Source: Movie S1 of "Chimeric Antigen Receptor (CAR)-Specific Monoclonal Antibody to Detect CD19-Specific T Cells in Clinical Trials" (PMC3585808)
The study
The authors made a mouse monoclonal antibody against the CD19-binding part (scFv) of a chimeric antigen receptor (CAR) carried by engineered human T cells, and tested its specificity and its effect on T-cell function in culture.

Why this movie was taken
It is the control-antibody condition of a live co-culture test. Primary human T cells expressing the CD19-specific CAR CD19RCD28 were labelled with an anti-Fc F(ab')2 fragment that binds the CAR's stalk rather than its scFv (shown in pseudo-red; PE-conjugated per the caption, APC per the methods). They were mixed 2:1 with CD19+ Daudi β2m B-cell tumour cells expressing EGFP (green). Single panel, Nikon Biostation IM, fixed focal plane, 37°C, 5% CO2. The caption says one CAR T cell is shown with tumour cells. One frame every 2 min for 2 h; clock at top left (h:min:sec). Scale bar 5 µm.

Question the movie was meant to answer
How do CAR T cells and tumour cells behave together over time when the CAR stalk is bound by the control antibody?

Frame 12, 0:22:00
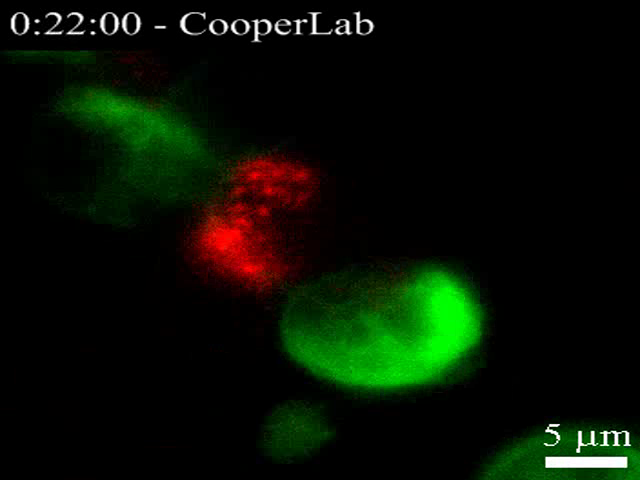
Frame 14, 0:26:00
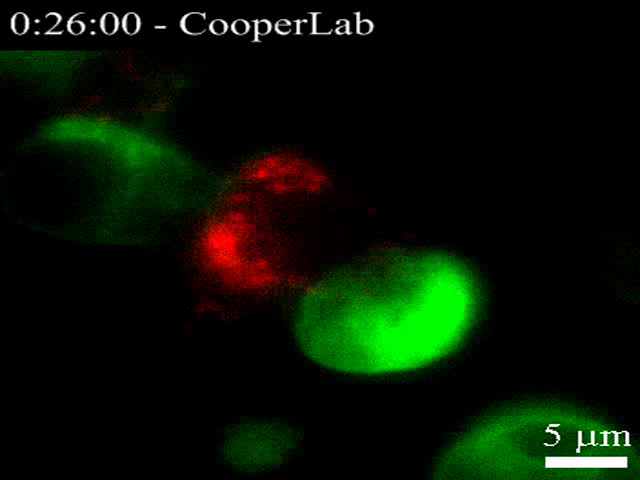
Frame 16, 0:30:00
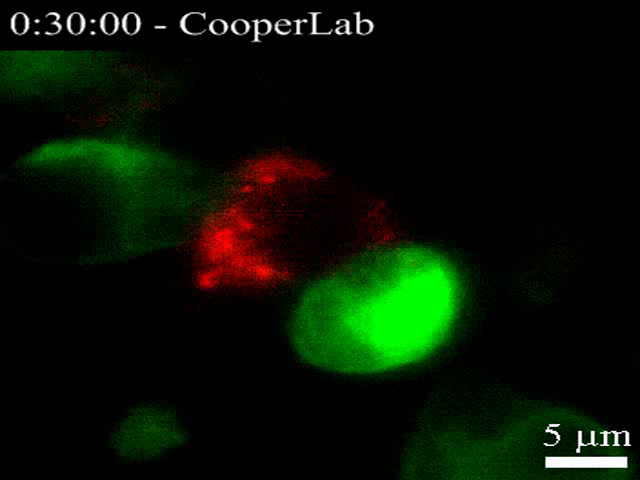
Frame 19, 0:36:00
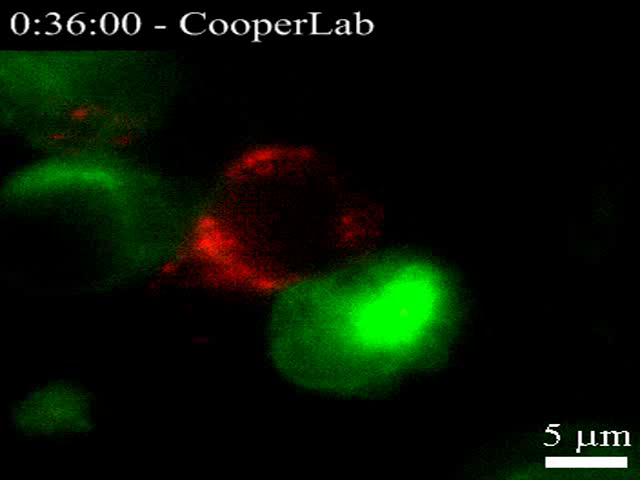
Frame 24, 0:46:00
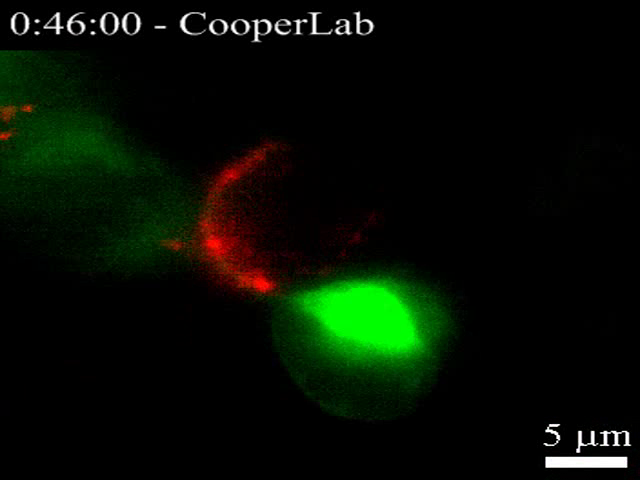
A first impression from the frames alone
The future balloon may be the side of the target that first faced the T cell, carried away by a slow half-turn. Seen: the dim side faces the T cell at 0:22-0:30. It then lies on the lower T-cell side at 0:40, below the core at 0:44-0:46, below and away at 0:54-0:58, and directly away from the T cell by 1:12-1:18. These positions form one ordered sweep of roughly 180 degrees in one direction, slowing afterwards. The notes treat rolling and ballooning as rivals, but one compartment could do both: turn as it inflates. Inference: the swollen region would then come from the contact-facing surface, where lytic granules would have been delivered, even though the finished balloon points away from the T cell. T-cell cortical flow, a tether or uneven inflation could supply the torque. An independent dim region forming on each side remains possible.

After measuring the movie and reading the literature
Dying tumour cell's balloon: relay, not clear half-turn
In one dying tumour cell beside a CAR T cell, the pale region seems to swing from the T-cell side to the far side, but it looks more like several pale lobes appearing in turn plus a smaller true turn, so the final balloon cannot be traced back to the killing contact.

No membrane mark, cortex marker or depth information exists, so the origin of the balloon and the cause of the sweep cannot be tested. Everything below concerns one tumour cell in one movie.

A tumour cell beside a CAR T cell brightens and condenses, then develops a pale part that ends as a large thin-walled balloon facing away from the T cell. The first reader proposed that one pale compartment was carried from the contact face to the far side by a half-turn.

The sweep is real. The pale direction about the bright core moves from about 160 degrees, facing the T cell, to about 338 degrees between frames 12 and 30, with small reversals, then levels off. The core's position inside the outline turns the same way.

That it is one compartment is not supported. Around frames 18-20 the pale patch facing the T cell refills while the left side empties. At frame 21 two pale lobes are separated by a cleft. At frames 29-31 a much fainter envelope appears beyond the still-visible rim of the lower lobe. From frame 31 to 36 two pale minima coexist. The core's long axis changes only 24 degrees from frame 21 to 40 while the pale direction changes 131, and a beak on the core turns about 26 degrees.

Several measurements go the other way. The angular intensity profile shifts by about 150 degrees in total. A rim streak drifts perhaps 85 degrees over frames 30-39, by eye. The two late minima drift together. The core is too round at frames 20-21 to exclude a large turn there. The faint envelope may have inflated out of the lower lobe rather than formed anew. Registration passed a rigid control but gave an opposite turn across frames 17-22. I therefore put the relay of lobes at about 65%, a true single half-turn at 15%, and an out-of-plane or focus effect at 15%.

The paper's phase panel resembles about 0:34: dense material faces the T cell, and a phase-bright, EGFP-bright zone lies on the far and lower side. This suggests, without proving, that the early pale face was not yet balloon.

In the blocking-antibody movie one target grows a balloon on one side without an obvious sweep, so a sweep is not needed for ballooning.

The source reports the 'green fluorescence blub' as killing and plots no direction. Large target blebs after lymphocyte attack are known (PMC8323222). What is left as new is the ordered placement of lobes in one cell, with its cause untested.

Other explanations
1. One compartment carried through a half-turn (first reader). For: monotonic sweep; items 1-4 listed against my reading. Against: co-existing lobes, envelope outside an existing rim, core axis and beak turning only 24-26 deg. About 15%.
2. Roll out of plane or focus/height change. For: abrupt redistribution at frames 18-20, fixed plane. Against: smooth sweep from frame 21. About 15% as the main cause.
3. Travelling bleb or moving loss of membrane-cortex attachment: a possible MECHANISM inside the relay account, not a separate share. For: lobes in one rotational order, notch drift. Against: a left lobe also appears back on the T-cell side at frames 28-32; no cortex marker. Untested.
4. Pushing by unlabelled neighbours: one lies left of the target in Fig. 6C-i. Untestable in two colours; about 5%.
5. Splice, repeat or scaling artefact: no zero-difference frame in the main movie; saturation alters the core edge only. Unlikely.

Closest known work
Nearest opened: PMC8323222 (passages). NK cells attack epithelial targets; granzyme B-linked actin depolymerization is followed by membrane leakage and large blebs in necrotic death. Same: large terminal blebs after lymphocyte attack. Differs: NK cells, epithelial targets; the passages returned do not follow bleb position relative to the synapse. Left as new: only the ordered one-way placement of dim lobes in 1 CAR T-cell target.
PMC3585808 (source; passages): same cell, bleb read as killing, no sweep.
PMC7817837 (opened by keyword, a check: only a methods passage returned) and PMC4522647 (opened by keyword, a check: no match): bleb cytoplasm and leader blebs; no rotating bleb found.
Not opened, abstracts only: PMC5709380 and PMC4632591 (bleb growth and retraction), PMC10585106 and PMC6563383 (actin at the synapse).
Ten searches found no report of target rotation carrying a synapse face away. 'Circus movement' blebs are recalled from memory, not found here.

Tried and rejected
Rigid registration as a sole test (passes a rigid control, unreliable under deformation). Frame-to-frame rim-texture correlation (r mostly 0.25-0.7) to follow membrane marks: too weak, cannot decide. Core-axis unwrapping through frames 20-21: ambiguous, not used as proof. Frames with merged bystander masks: ignored. Late S2 aggregates: lobes cannot be assigned to cells. S2 balloon angle: not measured.

